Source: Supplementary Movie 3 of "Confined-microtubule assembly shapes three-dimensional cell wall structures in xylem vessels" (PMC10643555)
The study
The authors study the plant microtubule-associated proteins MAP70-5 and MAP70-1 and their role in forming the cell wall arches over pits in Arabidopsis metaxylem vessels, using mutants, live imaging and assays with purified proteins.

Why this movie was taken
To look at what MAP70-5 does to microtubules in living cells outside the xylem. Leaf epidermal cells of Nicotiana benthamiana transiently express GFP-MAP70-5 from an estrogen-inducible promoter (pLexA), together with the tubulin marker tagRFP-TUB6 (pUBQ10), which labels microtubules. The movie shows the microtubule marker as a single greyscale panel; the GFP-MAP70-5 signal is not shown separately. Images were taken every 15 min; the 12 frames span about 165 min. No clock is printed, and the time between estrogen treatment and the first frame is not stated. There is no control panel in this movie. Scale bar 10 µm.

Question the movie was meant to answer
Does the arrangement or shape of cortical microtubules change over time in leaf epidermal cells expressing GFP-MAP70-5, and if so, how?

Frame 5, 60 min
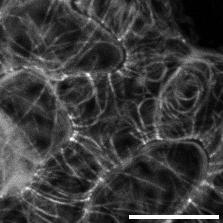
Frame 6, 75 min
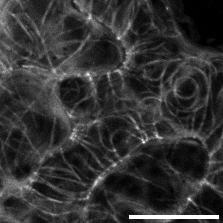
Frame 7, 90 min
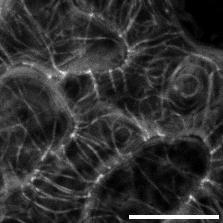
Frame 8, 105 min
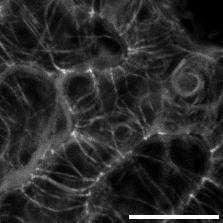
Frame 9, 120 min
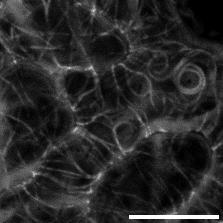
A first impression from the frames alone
The whorl condenses from outside in to a thick ring of constant inner size, fed by a tail-like bundle. Seen: multiple nested turns at 60-75 min give way to one compact ring at 105 min. The rim then thickens to about 3 µm outer width, with concentric strands at 120 and 165 min, while the inner track stays near 2.4 µm. A bundle on its upper-left side joins it from about 105 min, and nearby filaments become sparse. Inference: this resembles coarsening, in which the ring gains polymer while surrounding turns lose it, through template growth, sliding or capture of loose filaments. The constant inner size argues against continued constriction after 75 min. The 15 min interval hides the mechanism, and a focus shift could exaggerate loss of the outer turns.

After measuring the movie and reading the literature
A microtubule swirl becomes one bright ring
In one leaf cell making the plant protein MAP70-5, a loose swirl of microtubules turns into a single ring that gets much brighter and slightly wider-rimmed while staying about 2.4 micrometres across, an event the paper itself shows for this same ring.

Leaf epidermal cells forced to make MAP70-5 bend their cortical microtubules into circles. The finding concerns the first and largest whorl. It rests on one ring of four followed, in one cell, with no second in-cell movie, no control time-lapse, no z-stack and no bleaching of the ring. Cause and mechanism are therefore untested.

What is seen: at 60-75 min several nested turns surround a thin inner loop; by 105 min one ring dominates. Its diameter then stays near 2.4 µm in two fitting methods, except one frame where the second fit fails. Its raw brightness rises from 58 to about 78 while the frame mean falls from 49.5 to 30.0, so bleaching or display scaling cannot make the gain. The ring moves only with field drift.

What needs narrowing: thickening is only one to two pixels, and weak in the second measure. The upper-left bundle is not new at 105 min but present at 60 min, and it does not fade as the ring grows. Filament content around the ring falls by roughly a quarter to a third, yet mean tubulin signal there does not fall. Three neighbouring loops persist without clear thickening, though contrast rises in two of them, which a gradual focus or haze change could also cause. The ring's gain is unusual but not unique: 1.6% of other tissue pixels match it.

Interpretation: gathering of polymer on a closed loop, without further constriction, is the best account of this ring (about 60%). Coarsening at the expense of other rings is not supported. Feeding through the tail is only inferred. The paper's in vitro Movie 9 shows a tail winding into a loop of nearly kept size with roughly conserved signal, but with stabilised microtubules on motors. In leaf cells, bleached microtubules recovered within 60 s, and the authors could not separate sliding from treadmilling. A universal ring size is excluded by rings of about 3 to 9 µm elsewhere.

The source paper already shows the core event: Fig. 4b magnifies this very ring from whorl to thick circle, and the text says microtubules gradually assembled into circular bundles. What remains unreported, in what I read, is the measurement of diameter, signal and local filament loss. Searches found no other plant time course like it. This is a real but essentially published event; many rings in z-stacks with fast imaging would be needed to add to it.

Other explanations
1. Turnover: outer turns depolymerise and new microtubules grow along the ring. For: bleached microtubules in MAP70-5-expressing leaf cells recovered within 60 s (not measured on a ring). Against: nothing in the movie. The likelier route, about 55% of the accretion explanation.
2. Winding from the tail as in Movie 9. For: a tangential bundle persists and lies at the rim. Against: it neither shortens visibly nor fades. About 20% of it; the rest is undecided or mixed.
3. Focus or depth change. For: one displayed plane, z handling not found in the Methods passages read, haze inside the ring comes and goes (core 15, 44, 44, 21, 8, 8, 21), contrast also rises in rings B and C, and filament loss is not matched by mean-intensity loss. Against: diameter is kept, gain spans several frames, other filaments stay sharp. About 20% as main cause.
4. Bleaching or display scaling: rejected for the brightness gain, since raw values rise as the field falls.
5. Competition between rings (large ring draining small ones): not supported; 0 of 3 neighbouring rings shrinks away and disappears. About 5%.
6. Continued constriction after 75 min: disfavoured by peak diameter; the inner edge moves in by only about 0.2 µm.

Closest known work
NEAREST: PMC10643555 (source, opened): the same ring and progression in Fig. 4b, and tail winding in vitro in Fig. 6h. Left as new: only measurements (near-constant diameter with rising signal, local filament loss, a bundle already present at 60 min that does not fade), from one ring.
PMC4379470 (opened by keyword): bundles in vitro accumulate on curved nuclei that grow, curvature limited by rigidity; no cells, no MAP.
PMC8827652 (opened by keyword): MAP70-5 orders endodermal microtubules, bundling suggested; no rings in the passages returned.
PMC12435895 and PMC13039813 (search openings only, not opened): crosslinked FtsZ toroids and actin rings in droplets; other filaments.
Nine searches gave no other time course of this kind in a plant cell; the search covers titles and abstracts of open papers only.

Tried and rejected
A general fixed ring size: rejected by the spread of diameters. Steady strong thickening: reduced to 1-2 px, because a second profile measure shows it only weakly. Tail first appearing at 105 min: rejected. Tail being used up: not seen. Depletion in mean tubulin signal: not found. Uniqueness of the ring's gain: high but not unique. Bleaching or scaling as cause of the gain: rejected. Automatic fits to rings B-D were unstable in several frames in both attempts, so their diameters and widths are rough.

